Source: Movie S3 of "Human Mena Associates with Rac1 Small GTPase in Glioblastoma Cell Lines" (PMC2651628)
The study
The authors ask whether human Mena, an Ena/VASP family protein, is connected with Rac1, and what Mena does in cell shape and at the cell edge. They use siRNA knock-down, dominant negative GTPases, pull-down assays and FRET imaging in cultured cells.

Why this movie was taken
It is the control of a pair; the companion movie shows cells given siRNA against Mena. Here living U251MG human glioblastoma cells were transfected with a control siRNA and plated on a glass-bottom dish. Single grey-scale panel that looks like transmitted light; the exact optical mode is not stated for this movie, and no fluorescent marker is mentioned. The caption says one image every 30 s for 20 min, but the file has only 20 frames, so the true interval per frame is uncertain. No clock is printed. The black scale bar is 10 µm according to the caption.

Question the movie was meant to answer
What are the shape and extent of control cells, and how do their edges behave over time?

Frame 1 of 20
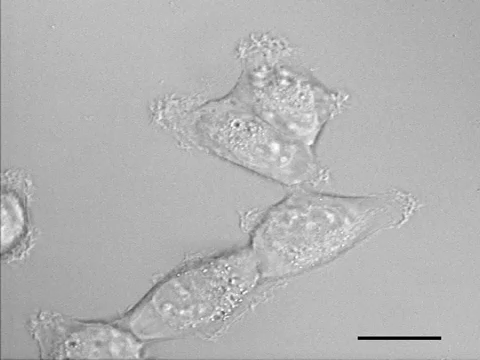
These are U251MG glioblastoma cells given a control siRNA, so they should retain their normal Mena. In migrating cells generally, active Rac1 drives branched actin assembly through WAVE and Arp2/3, pushing out thin lamellipodia. Ena/VASP proteins such as Mena gather at these edges and keep filaments growing by delaying capping and adding actin. Where a lamellipodium fails to stick, it lifts and folds back as a ruffle. The movie provides the baseline for asking how losing Mena alters cell shape and edge activity; with no marker, neither Mena nor Rac1 is seen directly.

The cells are already attached and polarised, touching neighbours in a pair and a chain. Their protrusive activity appears concentrated at corners and tips, where crinkled, frilled margins look like ruffles, with fainter fringes along some flanks. Between these sites the borders are smooth and often concave, as expected if contractile actomyosin bundles are pulling between adhesions. The thick cell bodies hold nuclei and granules, probably vesicles or lipid droplets, while the cell cut off by the field edge is more rounded yet still frilled. One frame cannot show whether any edge is advancing or withdrawing; the next frames must test that.

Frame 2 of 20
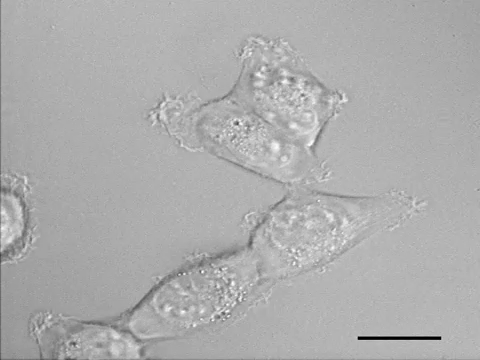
The cells rebuild their ruffles within a single frame interval while their bodies, mutual contacts and smooth concave borders barely move, so rapid actin turnover is confined to the tips and fringes already active in frame 1. In the upper cell of the pair, the dense crumpled crest gives way to a smoother, broader sheet with a thin frilled rim, its shoulder now wider though its outermost edge is no farther out. Its partner's free tip also reorganises: the diffuse frills become a loop-like fold and a sharply outlined margin along the lower side.

This fits lamellipodial membrane folding, moving back and flattening while new actin assembles at the edge, probably downstream of Rac1 and helped by Mena, though neither is visible. A change of focus could sharpen some folds, but it would not easily explain the altered outlines. The chain cell's far tip also changes from a blunt crest to a more pointed one, with little net advance. The steady borders between tips still suit contractile tension held between adhesions.

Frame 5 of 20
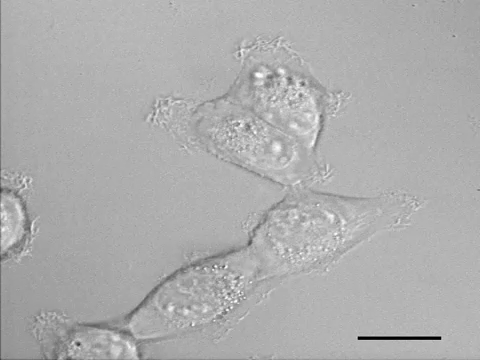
The cells keep remodelling ruffles at the same corners without travelling, so fast actin turnover sits on bodies and contacts that scarcely shift. The upper cell of the pair now has a clearer, smoother sheet between its frilled crest and its large vesicles. The folds there have probably moved back and flattened as the crest renewed itself, with no clear net advance. In its partner, the loop and sharp lower margin break into small frills that fade, leaving dense ruffles at the free tip. The chain cell's pointed tip becomes a broader, fainter fringe, so that point was transient.

The smooth borders are not entirely fixed: just below its side corner, the upper cell's outer flank draws in by up to about a micrometre while the corner stays ruffled, consistent with local actomyosin pull or a lost adhesion. Flank protrusion is intermittent. The chain's lower fringe reaches about a micrometre farther than in frame 2, but this only recovers its frame 1 extent. The ruffle on the rear flank of the cell bearing the far tip almost vanishes by frame 4 and begins to return. Repeated renewal with little displacement suggests that retrograde flow and weak adhesion nearly balance protrusion.

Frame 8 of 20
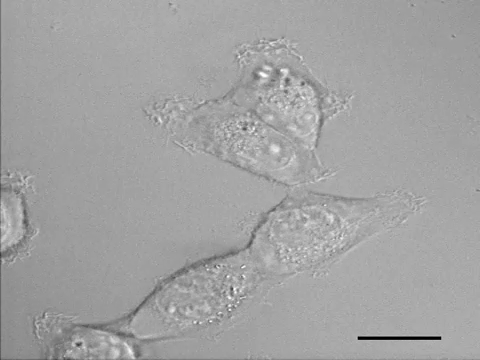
The cells keep cycling their edges through protrusion, folding and renewal, each corner at its own pace, so actin assembly is probably controlled locally. At the corner where the pair meets the chain, the frills of frame 5 first collapse into one taut point, then splay out again, and now form a slender fold angled away from the cell; the margin beside it straightens into a fine taut line. Near its free tip, the partner cell spreads a smoother, wider rim along its lower flank, which then gives way to a straight, rod-like ridge. That suggests a poorly attached lamellipodium lifting into a ruffle, though a bundled spike seen side-on is possible. Spiky projections on the free tip and upper crest appear in one frame and are lost by the next.

The frills along the chain's lower flank lose contrast, but the thin margin stays within about 0.3 µm of its frame 5 reach. Ruffling there has eased more than the sheet has withdrawn, which suggests the lamella remains attached when its edge is not folding. Cell bodies and contacts hold their places, which supports protrusion and retraction nearly balancing. Control cells thus show persistent ruffling with little net spreading.

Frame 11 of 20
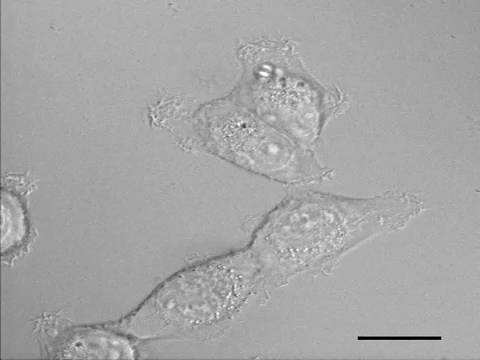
The cells still renew their ruffles without travelling, but the partner cell's thick cytoplasm now shifts while its thin edge holds. A curved shoulder already bounded its body at the start; the middle of that shoulder draws back by about a micrometre over frames 8 and 9 and stays back, widening the flat lamella, while the free tip's outer edge barely retreats. Actomyosin tension behind a still-adherent lamella would probably do this, though a slight focus shift may contribute. In the upper cell, a thin web fills the notch below the side corner and persists, plausibly a lamella spreading between adhesions.

The rod-like ridge is gone at frame 9, replaced by small changing frills, which favours a transient ruffle over a stable spike. The fold facing the chain turns into a scalloped rim, then a compact frill. Frills stand up again along the chain's lower flank, including a larger one below the junction, so ruffling there comes in bouts. Behind the far tip's lower ruffle, a bright elongated body appears at frame 9, brightens and moves about 0.6 µm inward by frame 11. It may be a fold carried back by retrograde flow or a ruffle closing into a macropinosome; fluid uptake is not seen. Rac1 and Mena activity remain inferred.

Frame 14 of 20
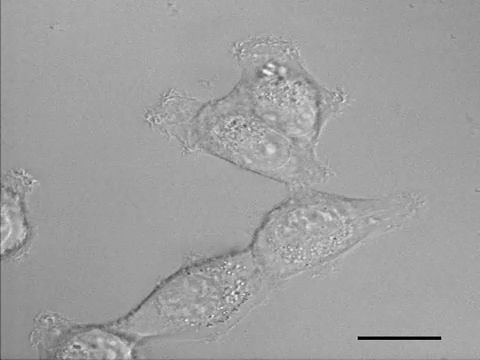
The cells keep their ruffling confined to the same corners, but the folds now organise differently at each. The upper cell's crumpled crest opens into a smooth sheet behind an arched, frilled rim, much as in frame 2, so the crest appears to alternate between crumpling and flattening. The partner's free tip likewise clears to a flat lamella rimmed by folds. Its lower corner folds up, shrinks to a compact loop, then frays into small frills. The margin between corner and tip becomes more concave, as expected for membrane under tension between adhesions. Beside the chain, the pair's smooth border gives way to a diffuse fringe that persists, perhaps lamellipodia overlapping at the contact.

In the chain, the far cell's rear flank raises a thin curved sheet in frame 12 and loses it in the next frame. Its far tip tapers and fades, and the neighbour's lower frills subside into a thin, smooth margin still at full reach, so folding has eased there without withdrawal. Behind the far tip, the bright body becomes compact and moves another micrometre inward. Such condensation could follow ruffle closure, since macropinosomes form from ruffles in other cells (PMC8355319), but a focus change could add to its brightness. The partner's shoulder remains, which favours a real boundary between thick body and thin lamella.

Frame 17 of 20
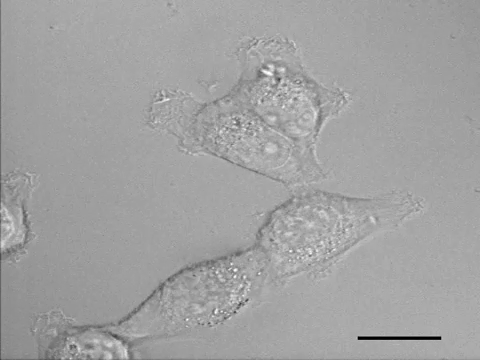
The chain cells now show movement inward from the edge as well as ruffling. The cell bearing the far tip draws its rear border toward that tip by about 0.5 µm, and by about a micrometre at the junction, continuing a slow drift that began around frame 8. At the chain's other end, the cell cut by the field edge pulls its body away by about 0.7 µm, so the neighbour between them is being lengthened from both sides. Actomyosin contraction in the two outer cells could explain this, with the middle cell stretching to keep contact. A thin wisp appears outside the rear border by frame 17; it could be a retraction fibre, but this flank carried a thin sheet at frame 12, so a new frill is more likely.

The middle cell loses its thin lower fringe in steps, so its granules now lie close to the visible margin; withdrawal is likely, although a slight focus change could hide a very thin sheet. The far tip meanwhile broadens and frills again, while the bright body behind it stops moving. In the pair, fine wrinkles refill the partner's cleared lamella and a brief ridge forms, while its lower corner becomes a rounder rim. Its free tip still gains no ground.

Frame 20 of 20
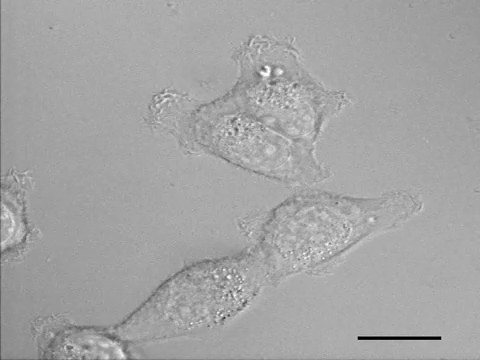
The chain cell bearing the far tip switches protrusion back on at its rear flank, where ruffling had dwindled to nothing by frame 16. The wisp of frame 17 becomes a thin, curved sheet in the next frame, then stays and gathers frills, so a new lamellipodium fits better than a retraction fibre. Its rim reaches about 2.5 µm from the thick body, but only to the line where ruffles stood in frame 1; part of that width comes from the body having drawn inward. Local Rac1–Arp2/3 actin assembly probably drives the sheet, with Mena perhaps sustaining filament growth; why it restarts here is unknown. The far tip smooths from streaked frills into a flat lamella with a rounded rim, without clear advance.

The middle cell's lower fringe shows only two short curved wisps in frame 18, near its former margin, and none afterwards. They could be brief protrusions or the last folds of a sheet too thin to see. The end cell draws away a little further. In the pair, folds condense along the free tip and upper crest with clearer lamella behind, while the corner facing the chain briefly sharpens into a frilled knob and subsides. Over the movie, control cells keep their extended shapes while ruffling persists at established corners and comes and goes along some flanks.

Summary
These control-siRNA glioblastoma cells hold their shape between adhesions and contacts while continually rebuilding thin, ruffling edges. In other cells, Rac1-driven branched actin and Mena-assisted filament growth power such edges, while flow and contractility draw material back. None of these is seen directly here.

Ruffles changed by frame 2, and the same corners stayed active to frame 20. That is about 9.5 min at 30 s per frame, or 20 min if the frames span the full stated time. The upper crest crumpled (frame 1), flattened (frame 2), opened behind an arched rim (frame 14) and condensed again (frame 20). The middle of the partner's thick shoulder drew back about a micrometre by frame 9, widening a lamella already present.

In the chain, the middle cell's lower fringe kept nearly its full reach at frame 14, then was lost by frame 17 apart from brief wisps in frame 18. The far cell's rear flank ruffled in frame 1, weakened and partly recovered until frame 12, fell quiet by frame 16, and formed a sheet again in frames 18–20. Over the second half, that cell's rear border also moved inward.

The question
Control cells are extended and polygonal or spindle-shaped, with concave borders between tips. The fully visible cells are roughly 15–23 µm long by the captioned scale. Their edges ruffle persistently, mostly at established corners, and the main tips end within about 0.6 µm of where they began. Some flanks protrude intermittently, and the chain shows slow retraction and renewed protrusion (frames 14–20).

The movie answers the question clearly for shape and for the presence of ruffling. It answers only partly for dynamics, because the frame interval is uncertain, few cells are complete and neighbours restrict them. It cannot show that Mena causes any of this. The companion movie has one complete, isolated cell, about 35 µm wide at its start and also ruffling, so contact and cell number confound the comparison; more cells and rescue experiments are needed.

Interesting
1. The chain's middle cell lengthens by roughly 2–3 µm between frames 1 and 20 as both its junctions shift outward, while its lower fringe disappears. Neighbours may be stretching it, and tension may suppress protrusion, as membrane tension limits actin assembly in neutrophils (PMC4900667). The lengthening is fairly sure; the cause is speculative. Cutting one junction by laser, or inhibiting myosin, while imaging a Rac1 FRET sensor would test this.

2. The far cell's rear-flank ruffle fades and returns more than once at nearly the same place, reaching the same outer line although the thick border has moved inward. A lasting adhesion or local Rac1 activator may mark the site, though chance recurrence is possible. Confidence is good for recurrence and low for mechanism. Longer imaging of paxillin with Rac1 activity would test it.

3. A bright body appears behind the far tip's lower ruffle at frame 9, moves about 1.7 µm inward by frame 14 while becoming compact, then stays almost still to frame 20. It could be a macropinosome formed from a closing ruffle, as described in other cells (PMC8355319), or a fold or granule carried inward by retrograde flow. The movement is fairly sure; its identity is not, because no engulfment is seen and focus could affect its brightness. Fluorescent dextran uptake with z-stacks would test it, comparing control and Mena-depleted cells.

